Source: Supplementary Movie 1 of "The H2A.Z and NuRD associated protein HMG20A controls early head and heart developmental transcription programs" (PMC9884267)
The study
The authors ask what the chromatin-binding protein HMG20A does in human cells, in Xenopus embryos and in mouse embryonic stem cells (mESCs) that are differentiated into neural crest cells or cardiomyocytes. They compare wild-type mESCs with Hmg20a-depleted clones.

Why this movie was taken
It is the wild-type member of a set of four; the other three show depleted clones #06, #26 and #48. The wild-type identity comes from the file order and the supplement's list, not from a label in the frames. The mESCs were grown as embryoid bodies in hanging drops (1000 cells each), then transferred on Day 6 to gelatin-coated wells, and filmed live at Day 7.5 of the cardiomyocyte protocol. It is a single greyscale transmitted-light view with no fluorescent marker visible, 20x magnification. No scale bar or clock is printed; frame interval and duration are not stated.

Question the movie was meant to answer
What is the behaviour of the wild-type cultures at this stage of the protocol, and is there any movement within them?

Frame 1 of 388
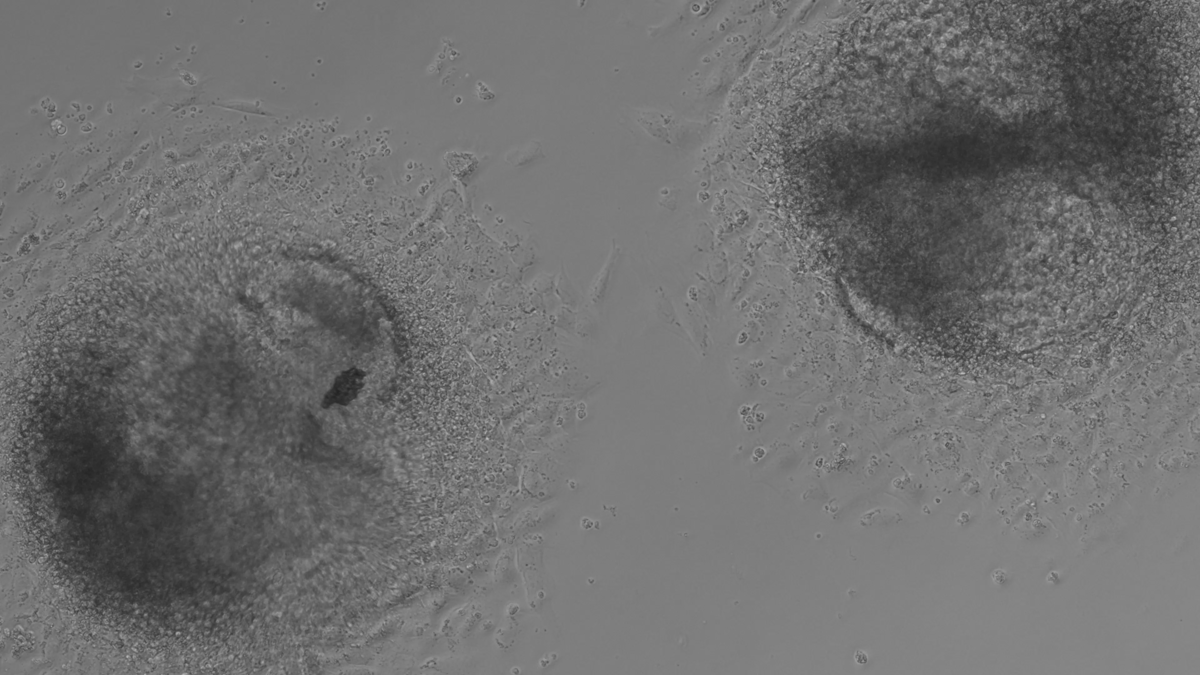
Two embryoid bodies, each grown from about 1000 wild-type mESCs, have attached to gelatin and are spreading while their cells differentiate. Each keeps a thick, multilayered core, dark because many cell layers scatter the light, and sends out a skirt of flatter cells. A few spindle-shaped cells have moved into the bare gap between the two bodies, which fits migratory mesenchymal or fibroblast-like cells, though shape alone cannot fix their identity. The cores are uneven: paler, thinner domains with curved borders lie beside dense ones, perhaps folds or early fluid-filled cysts. The small, very dark clump on one body may be compacted dead cells or debris.

In other mESC work, mesoderm inside such bodies yields cardiomyocytes that start beating at around Days 7 to 8. Spontaneous action potentials let in calcium, calcium release from internal stores adds to it, sarcomeres shorten, and gap junctions spread the excitation so that a patch contracts together. HMG20A, a chromatin-binding protein, may help set the gene programme leading there, so this culture is the reference for the depleted clones.

A single frame cannot show contraction, and no marker identifies cardiomyocytes. The test is whether a patch of core repeatedly shortens and relaxes, pulling its neighbours along.

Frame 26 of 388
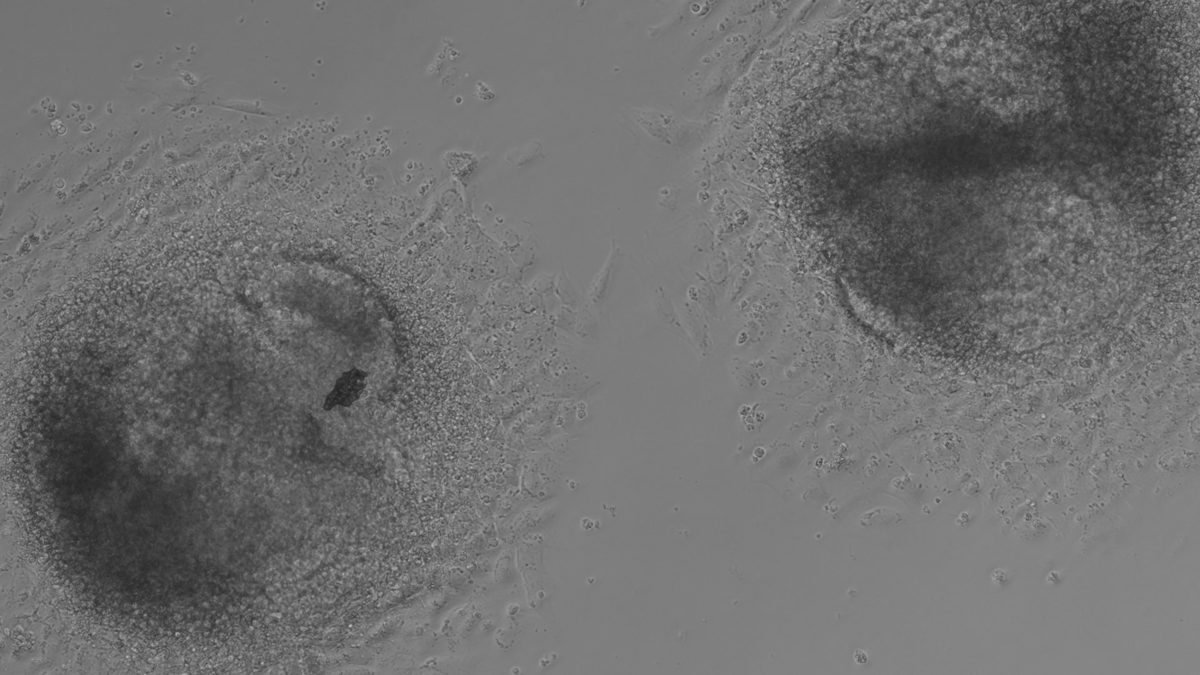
One embryoid body, the one carrying the dark clump, was probably finishing a brief contraction as the movie opened. In frame 1 its core cells are smeared into short streaks on two opposite flanks and sit slightly inward of where they settle. They are crisp from frame 4, and by about frame 11 the cells and the clump have drifted outward into positions they hold through frame 26. Drawn-in tissue that springs back is what a released contraction should look like, and the unmoved spindle cells between the bodies exclude a stage jolt.

If this was a beat, calcium would have been pumped back into stores and out of the cells, letting sarcomeres release and the stretched, gelatin-anchored tissue recoil. Quiet would then last until pacemaker-like cells reach threshold again. One episode cannot establish rhythm or cardiomyocyte identity.

The second body stays crisp through frame 25, but at frame 26 the cells of its paler dome soften while its skirt stays sharp. They have not visibly shifted, so this may be the start of its own movement or a small local change of height.

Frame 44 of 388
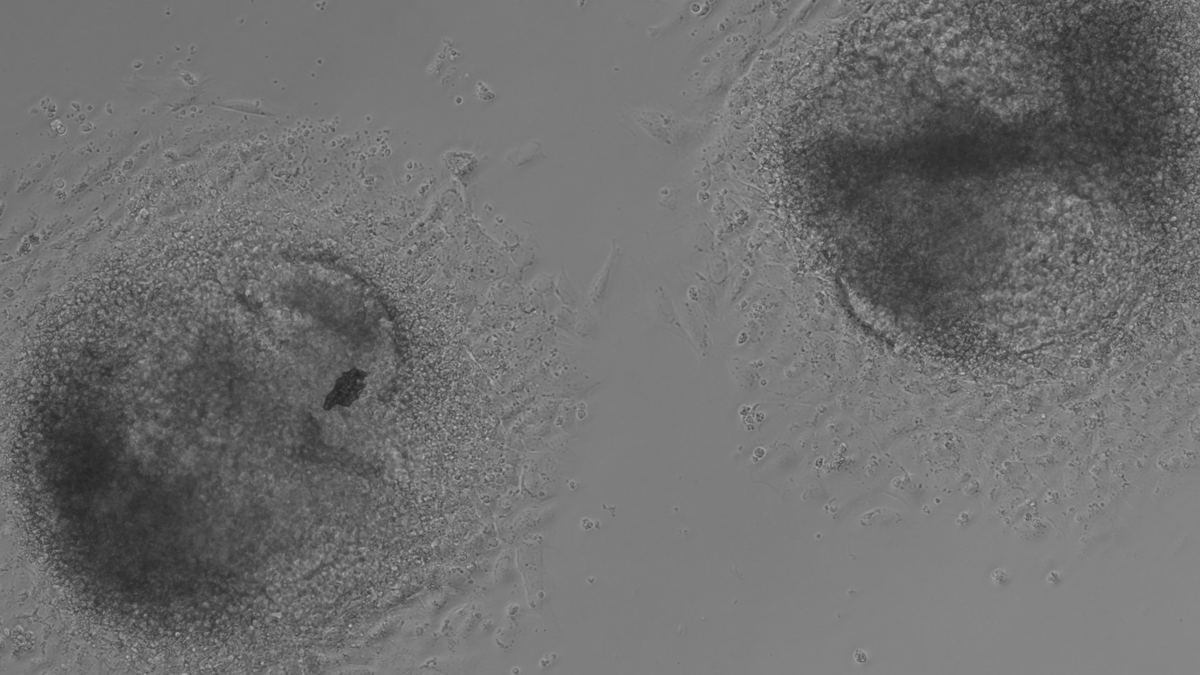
Both embryoid bodies now contract at nearly the same time, each drawing its own core inward and then letting it go. In the second body the softening seen at frame 26 becomes long streaks from frame 31 to 36, and cells of the dome and of the tissue around it are displaced toward the dense tissue at the dome's inner margin. They are crisp by frame 37 and almost back by 44. The first body's core smears over the same frames and shifts less far, toward its own centre; it is still soft and slightly drawn in until frame 43. The skirts and the spindle cells stay put, which argues against a stage jolt.

The dome's texture and edge crease at frame 44 match those before frame 26, so the tissue has returned to its starting state. Coupled cardiomyocytes shortening on a calcium rise and then relaxing would explain this better than a cyst losing fluid, which should leave a lasting change. The second body seems to start slightly ahead. One near-coincidence cannot tell whether the two share a trigger or have separate pacemakers, and no marker shows which cells pull.

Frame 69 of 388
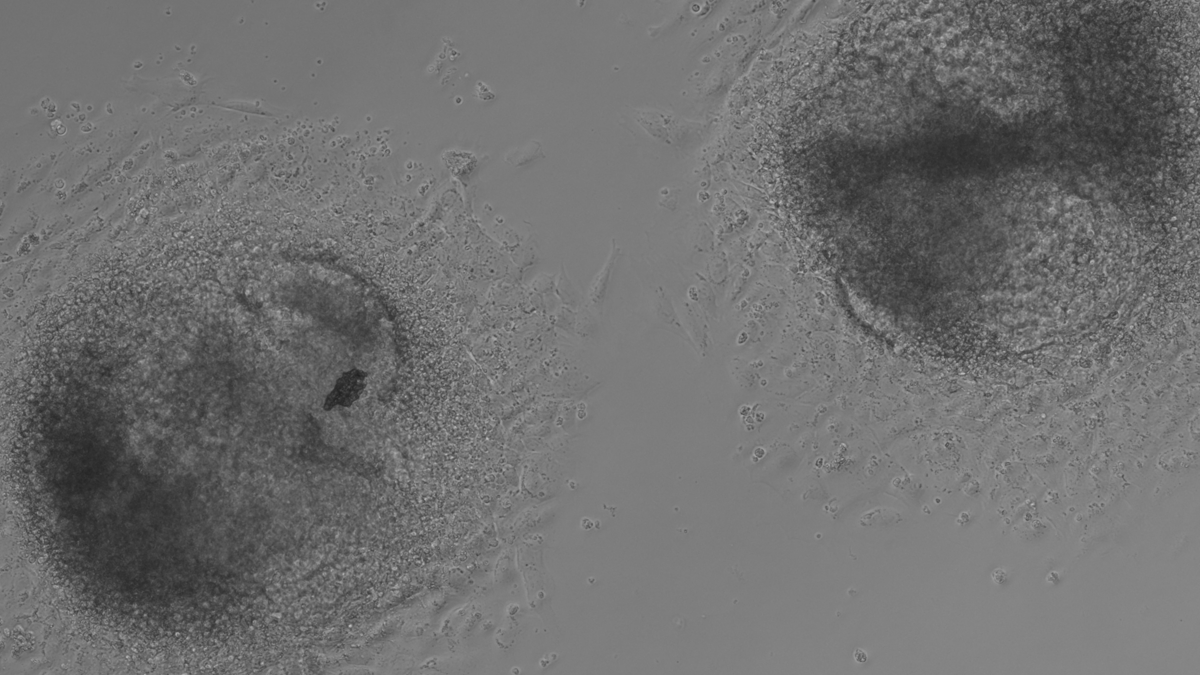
Both embryoid bodies are mechanically at rest for almost all of this interval. A last trace of recoil fades by about frame 51, and the two cores, the second body's dome and the dark clump then hold their positions through frame 69.

The dome's arrangement is the one it had before it contracted. This is therefore probably the resting state, with calcium low and sarcomeres released, rather than a held contraction or a collapsed cyst. Force rises and falls quickly compared with the pause, as expected when pacemaker-like cells must depolarise slowly back to threshold. Without a known frame interval, the length of the pause cannot be given.

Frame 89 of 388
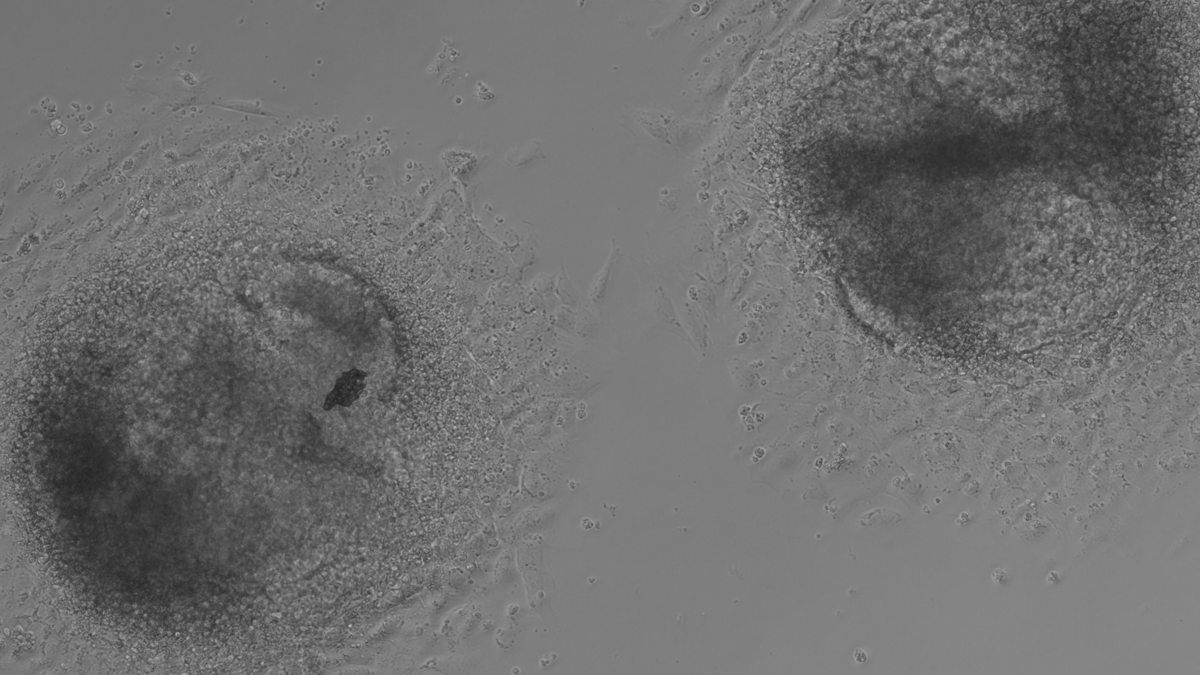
Both embryoid bodies contract again, still almost together, which strengthens the case for recurrent beating in each. The first body leads this time: from frame 72 to 79 its core is smeared and drawn well inward, with the clump carried along, while the second body's cells are streaked around the dome but on average still close to rest. From frame 80 to 88 the second body is clearly drawn in and the first has largely returned. Both are crisp and almost back by frame 89, and their skirts stay sharp throughout.

The inward pull and return in the same tissue make one-off fluid loss from a cyst unlikely. Coupled cardiomyocytes shortening and relaxing would explain it, with force spreading through cell-cell contacts and fading where cells grip the gelatin, but no marker shows which cells pull.

At frame 31 the second body seemed to be slightly ahead and now the first is. A reversal of order is hard to explain if one body simply drives the other. Each picture is held for eight or nine frames here, so beat length and rate cannot be read.

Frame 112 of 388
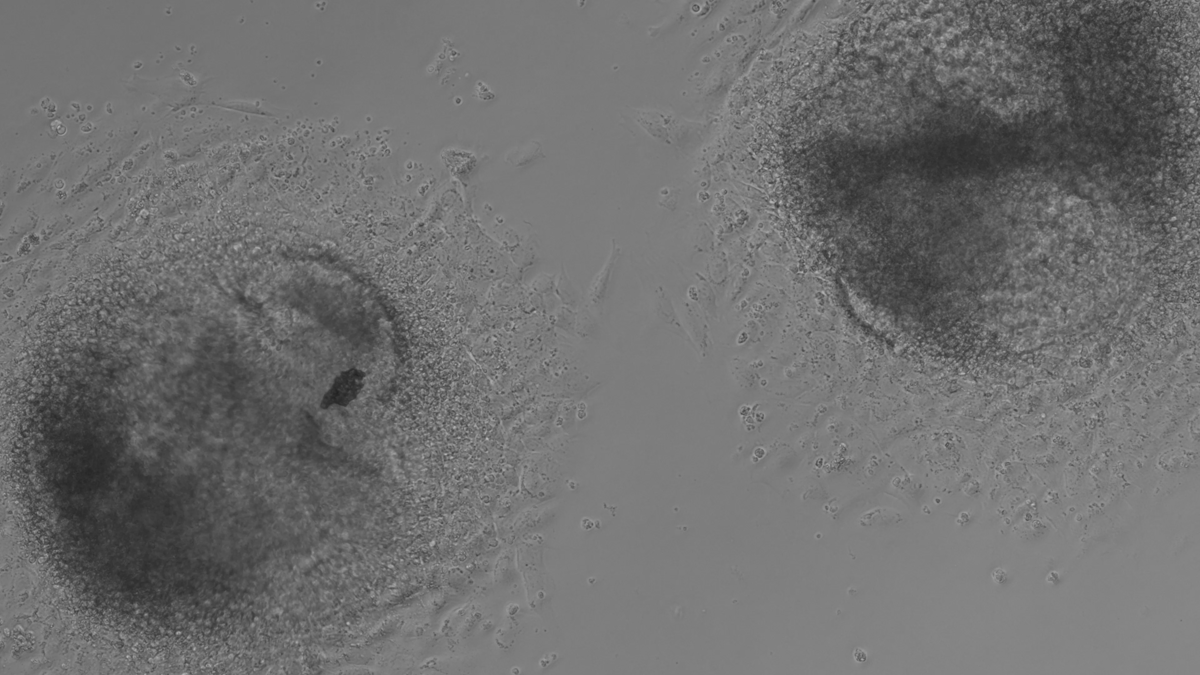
The first embryoid body, the one with the dark clump, contracts again after a full rest. Both cores are still and crisp from about frame 93 to 111. At frame 112 cells across much of the first body's core are smeared and drawn toward its centre, the crease beside the paler lobe looks longer, and the clump has shifted slightly inward as a passive load. The outer skirt and spindle cells stay sharp, which again points to force generated inside the core. Coupled cardiomyocytes shortening after a calcium rise would probably explain it.

The second body's dome softens in the same frame without yet shifting, much as it did at frame 26 before it contracted, so it is probably just beginning. The first body has now started near frames 31, 72 and 112, an even spacing of about 40 frames that fits a pacemaker-like cell group, although held pictures blur the timing. The two bodies have so far started close together each time, so a shared trigger, weak coupling or similar independent rhythms all remain possible.

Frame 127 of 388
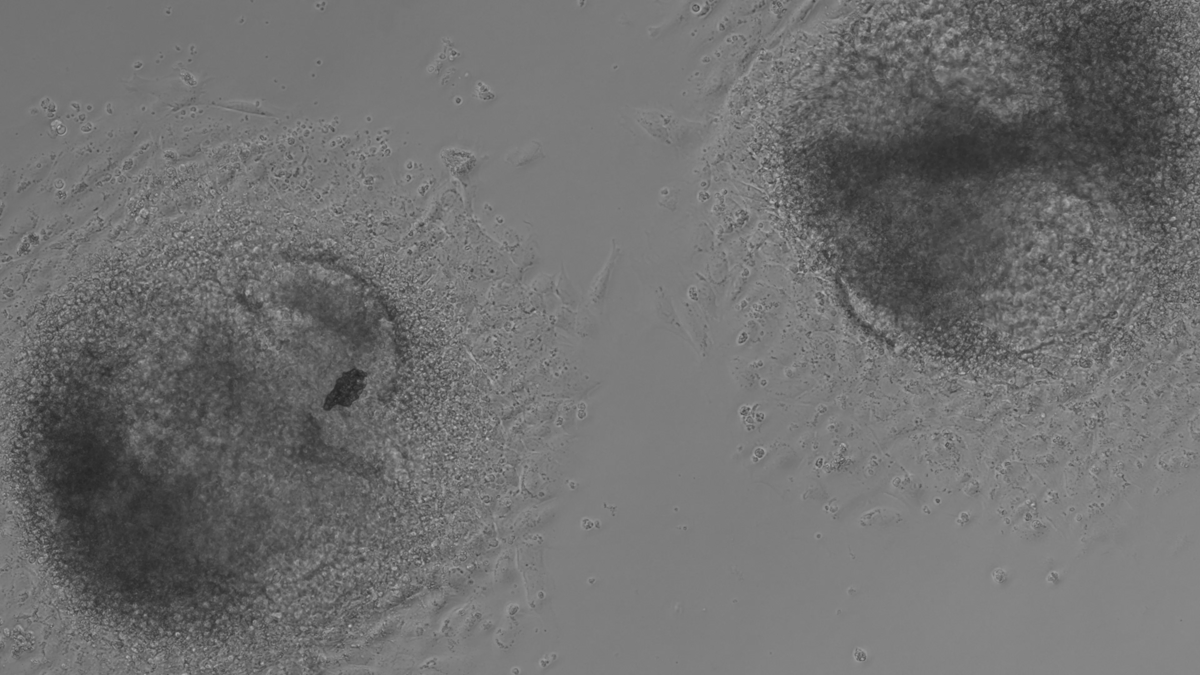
The second embryoid body contracts for a third time while the first is already relaxing. Its dome stays softened but in place until frame 121. From frame 122 to 126 its cells are streaked and drawn strongly toward the dense tissue at the dome's inner margin, and by 127 they are crisp and most of the way back. This reversible, repeated inward pull makes one-way fluid loss from a cyst unlikely. Coupled cardiomyocytes, shortening as calcium rises and releasing as it is cleared, probably drive it.

The first body's core stays drawn in until frame 121, eases at 122 and is almost back by 127, its dark clump moving outward with it as elastic recoil would carry it. The first body therefore reaches its shortened state ahead of the second, as it did near frame 72, while near frame 31 the second seemed to lead. Similar independent rhythms would allow this, although held pictures could hide a fixed delay between them.

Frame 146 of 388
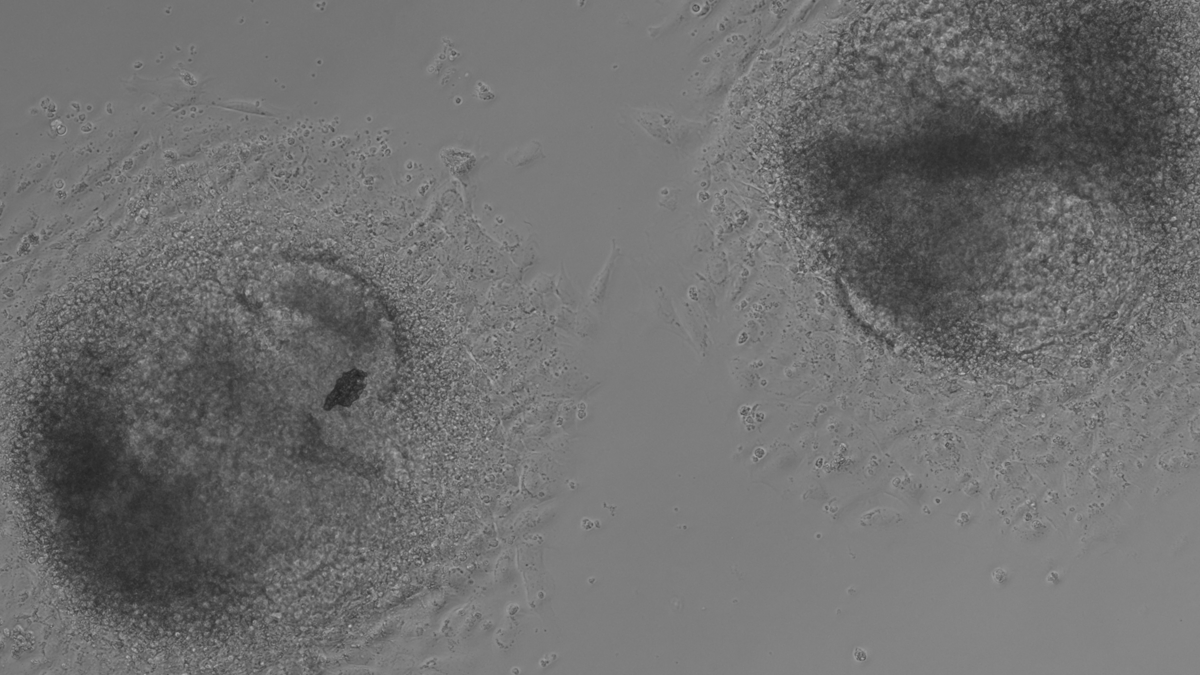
Both embryoid bodies finish relaxing and then rest. The second body's dome is still drawn in by a small fraction of its full excursion until frame 135, then eases outward and is back at its resting arrangement by about frame 141, with its texture and edge crease as they were before the contraction. The first body has only a trace of recoil left at frame 127, and its core and dark clump then stay in place.

The last part of the recoil is slower than the pull, as expected when calcium is cleared gradually and stretched, passive neighbours draw the tissue back. The dome has now returned to the same arrangement after each of its contractions, so this is probably rest, with sarcomeres released. The pauses do not weaken the case for spontaneous beating, but held pictures mean their length cannot be measured.

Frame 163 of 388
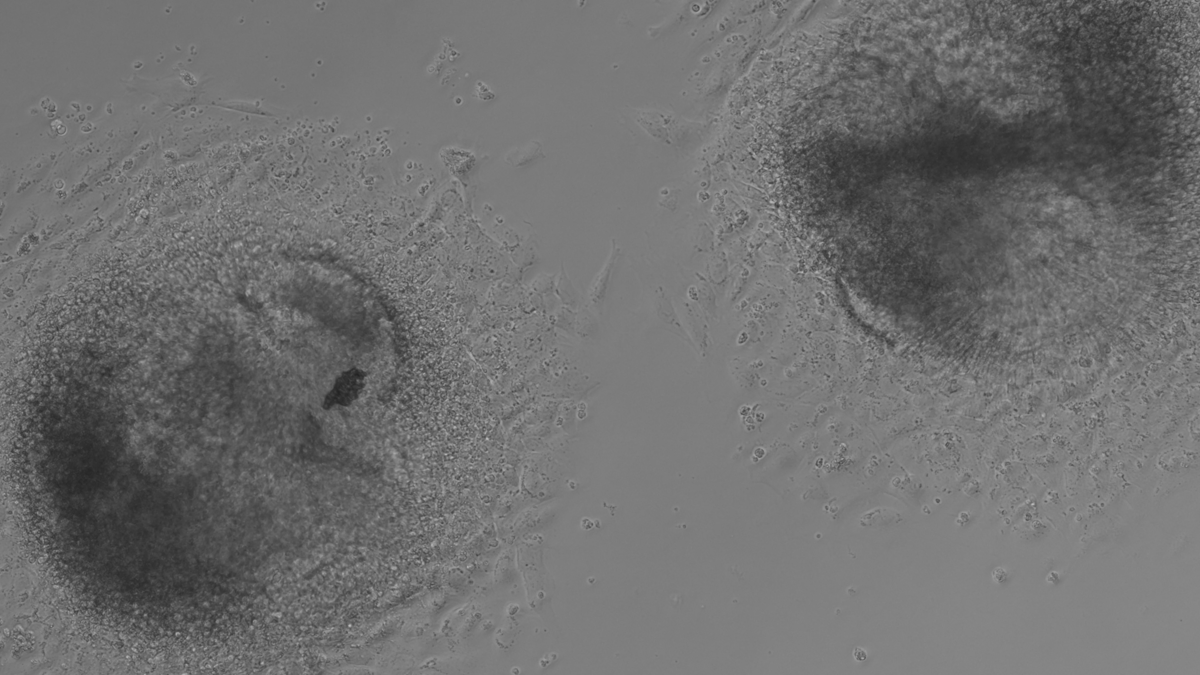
Both embryoid bodies contract again, now clearly one after the other. The first body's core is crisp through frame 155, then smeared and drawn inward from 156 to 162 with its clump carried slightly inward, and by 163 it is already returning. The second body stays crisp and at rest until frame 162; at 163 its cells are streaked around the dome for a fourth time while its skirt stays sharp.

The second body's movements begin near frames 28, 72, 117 and 163, about 45 frames apart, and the first body's near 31, 72, 112 and 156, about 42 apart. Even spacing suits pacemaker-like cells repeatedly reaching threshold and recruiting coupled cardiomyocytes, though held pictures prevent a true rate.

The second body now follows by about seven frames, after three near-coincidences in which it may first have led. A growing lag is what two independent rhythms of slightly different period would produce, but weak coupling with a lengthening delay through the gap cells is not excluded.

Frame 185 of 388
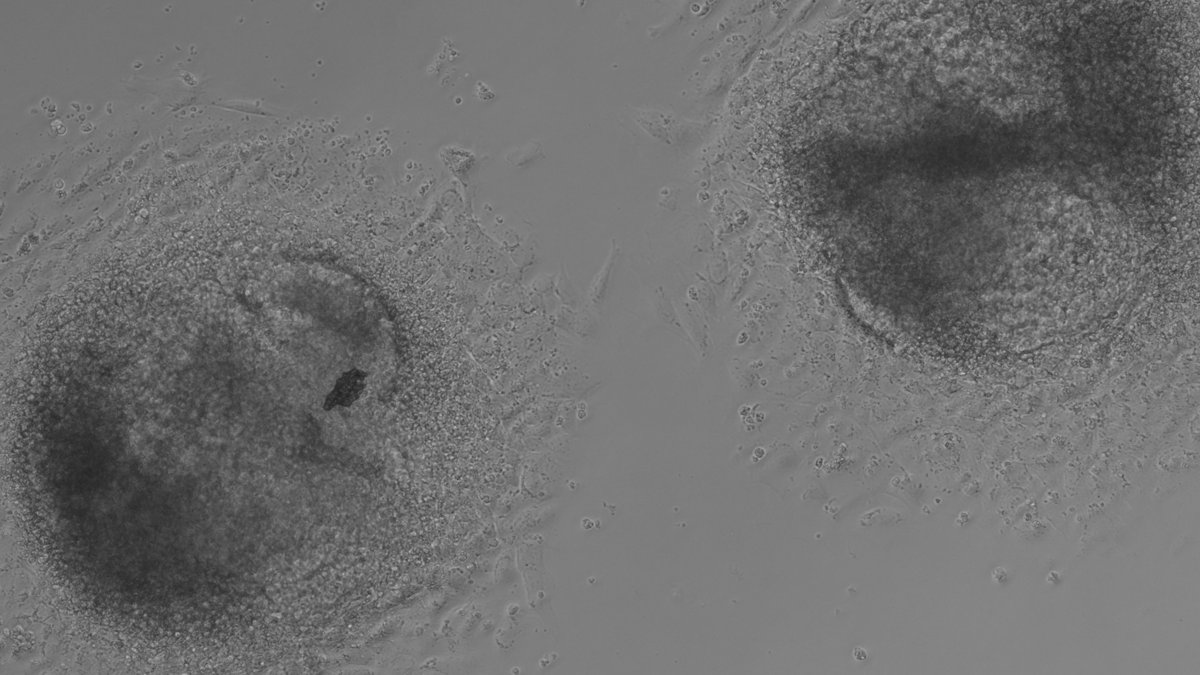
The second embryoid body completes its fourth contraction and settles back to rest. Its cells are streaked from frame 163 but on average little displaced, then clearly drawn inward from 167 to 174, crisp by 175 and back in their resting arrangement soon after 181. The first picture probably catches early shortening and the second the shortened tissue. Cells of the dome and of the tissue beyond it all move toward the dense tissue at the dome's inner margin, so the strongest pull probably lies there, with coupled cardiomyocytes dragging passive neighbours and the anchored skirt limiting the spread. Calcium clearance and elastic recoil would explain the return.

The first body is in the last part of its own recoil until about frame 174 and then still, so the two are out of step here: one relaxes while the other shortens. Delayed coupling remains possible. The abrupt changes between held pictures prevent any measure of relaxation speed.

